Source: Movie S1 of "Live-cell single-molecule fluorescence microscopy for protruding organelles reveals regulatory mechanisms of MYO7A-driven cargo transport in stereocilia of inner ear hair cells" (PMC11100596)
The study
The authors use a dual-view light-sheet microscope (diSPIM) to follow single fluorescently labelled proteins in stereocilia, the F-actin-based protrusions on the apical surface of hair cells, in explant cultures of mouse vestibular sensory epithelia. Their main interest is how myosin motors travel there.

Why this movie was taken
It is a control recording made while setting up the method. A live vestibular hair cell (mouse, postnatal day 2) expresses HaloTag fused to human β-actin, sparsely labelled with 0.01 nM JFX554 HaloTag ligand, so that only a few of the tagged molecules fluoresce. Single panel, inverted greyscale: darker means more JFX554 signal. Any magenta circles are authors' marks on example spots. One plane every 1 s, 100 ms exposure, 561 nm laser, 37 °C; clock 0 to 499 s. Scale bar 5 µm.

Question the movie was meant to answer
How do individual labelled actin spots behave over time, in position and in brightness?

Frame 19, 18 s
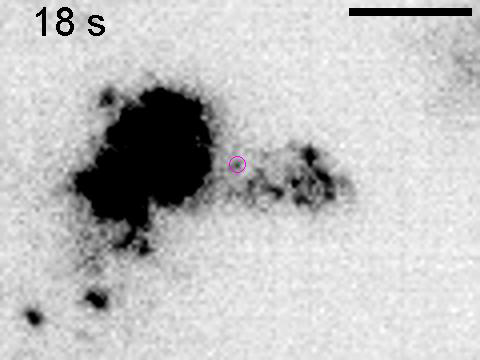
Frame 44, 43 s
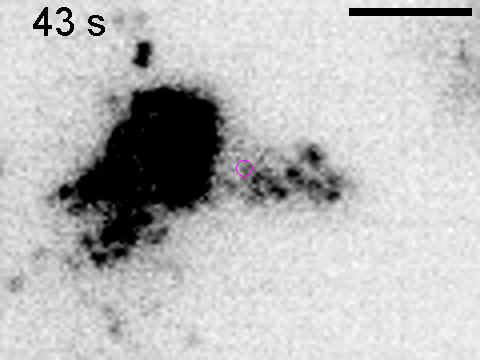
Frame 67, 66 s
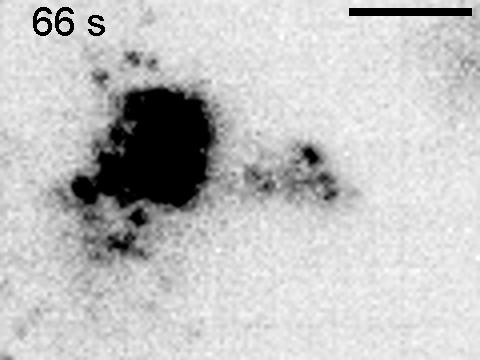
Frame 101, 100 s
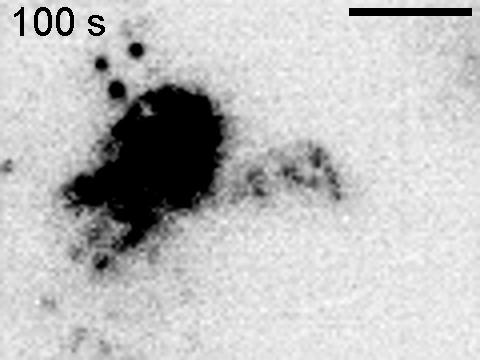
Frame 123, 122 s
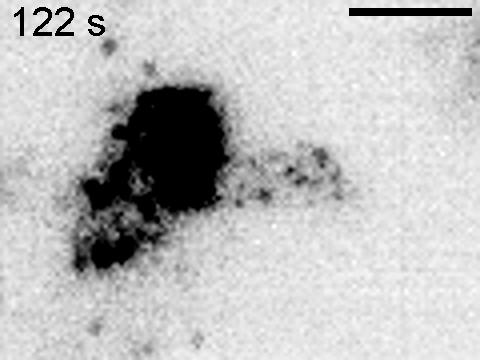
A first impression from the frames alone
Marked spots advance towards the tips in jumps of 0.3-0.8 µm separated by pauses, in a file listed as an actin control. Earlier notes tracked five marked spots moving 0.7-1.4 µm, all tipward, while neighbours stayed put. In the clearest case, at 278-279 s, one site goes dark as another appears about 0.5 µm tipward. Known stereocilia cores are stable, so incorporated actin should not do this. Either the file is the anchored MYO7A movie (favoured, by comparison with the other files) or something carrying actin moves. If it is MYO7A, the jumps look too fast for published slow myosin-7a walking and fit release, brief diffusion and rebinding. That leaves unexplained why no marked track goes towards the base. The authors chose the examples, so direction may be selected.

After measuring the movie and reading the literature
Mislabelled movie: known stepwise motor movement, not actin
The circled spots do appear to hop towards the tips, but the file is the authors' movie of a myosin-7a motor tethered to actin filaments, they already plot these hops, and counting all spots shows no preference for the tip direction.

The first reader saw circled spots jump towards the stereocilia tips in a file listed as an actin control. The hops are visible; the listing is wrong.

What counts against a strong reading comes first. Three blind counts of all spots found no robust preference for the tip: 25 tipward and 21 baseward hand-overs against about 20 of each by chance, mixed results under stricter rules, and 85 against 79 in a grid scan. Only the first count recovers a tip excess in dimerised myosin-7a (21 against 9), and even it misses RK/AA, a published mover. A few real events could therefore hide. A motor-dead construct, faster frames and a second movie of this construct were not available.

Observation. In one cell, five of five circled runs go tipward by 0.6-1.4 µm, and nine of nine marked steps fit at about 0.24-0.75 µm. Seven of nine show one site dimming as the next brightens more than the same pair does at most other times, but the examples were chosen by the authors and the p values are uncorrected; two fail. Two are clean, at frames 250 and 280; the second is the event the first reader named. Neighbours do not shift, so drift is excluded for the large jumps.

Identity. Figure 5d shows this cell, and its kymogram contains the dash and staircase measured here. Media-3 is the actin cell of Figure 1e. The clocks of two other files fit the same reordering: S10, S11, S1, S2 and onward. The file is Movie S10, truncated myosin-7a tethered to actin filaments through a harmonin fragment. The reader had the motor right but chose membrane anchoring, which is Movie S7.

Explanation. The authors infer movement only when the tail lets go. Release and rebinding is my preferred reading, but it is inferred, and coincident blinking remains a serious rival for individual steps. The absence of baseward marked tracks is explained by selection: the legend says circles mark directional molecules.

Prior report. The preprint describes and plots these events. The published version, PMC12402077, repeats them as possible stepwise movement and notes that monomers without dimeriser occasionally do the same. What is left is small: the marked jumps exceed the stated 100-200 nm, and Figure 5d repeats the time labels of Figure 4d. With the file correctly identified, the paradox of moving core actin disappears.

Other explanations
1. Coincident blinking: one fixed molecule goes dark as another lights up. For: blind hand-overs are near shuffled rates and similar both ways, 2 of 9 marked steps fail the hand-over test, and examples were chosen from about 500 s. Against: the frame 250 and 280 hand-overs exceed all 70 reversed windows. About 35% for a typical marked step, about 15-20% for those two.

2. Walking too fast to resolve. Published velocities, 101±53 nm/s for dimers and 84±44 nm/s for this construct, rarely give 0.5-0.75 µm in 1 s. About 10%; the within-gap motion is not observed.

3. Actin or an actin carrier moving in a stable core. Needs the file to be S1, excluded by checks. About 1%.

4. Membrane-anchored MYO7A (S7), the first reader's favoured identity. S7 has 0.3 s frames and matches media-9. Under 1%.

5. Drift or bundle movement. Neighbours stay flat. Under 3% for jumps above 0.3 µm; circle shifts below 0.15 µm may be drift.

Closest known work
PMC11100596 (opened, source): same cell and same molecules plotted; differs only in the stated step size. PMC12402077 (opened, Nat Commun 2025, published version): the same construct as Fig. 5e and Supplementary Movie 10; only stepwise movement detected, frequency slightly up after drug (P = 0.033), velocity 84±44 nm/s. It adds that MYO7A-HMM monomers without dimeriser also relocate stepwise at low frequency. My text search there for 'step size' and 'step-size' found no stated value. Its figures and movies were not opened. What is left as new: only the size mismatch. PMC11142366 (not opened): Research Square copy of the preprint. PMC5346999 (not opened): large steps of myosin-X, another motor.

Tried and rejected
Bundle registration returned near-zero shifts and was not used; flat neighbours served as drift check. Whole-cell correlation follows cell-body change. Two-step chains: one tipward here at one of three thresholds, one baseward in the actin file at all three; not evidence. The exclusive-link and grid tests lack power on the dimerised control. An earlier draft called frames 258-259 an exact hand-over; the traces do not support that. A possible 1.3 µm jump at 290-291 could not be secured.

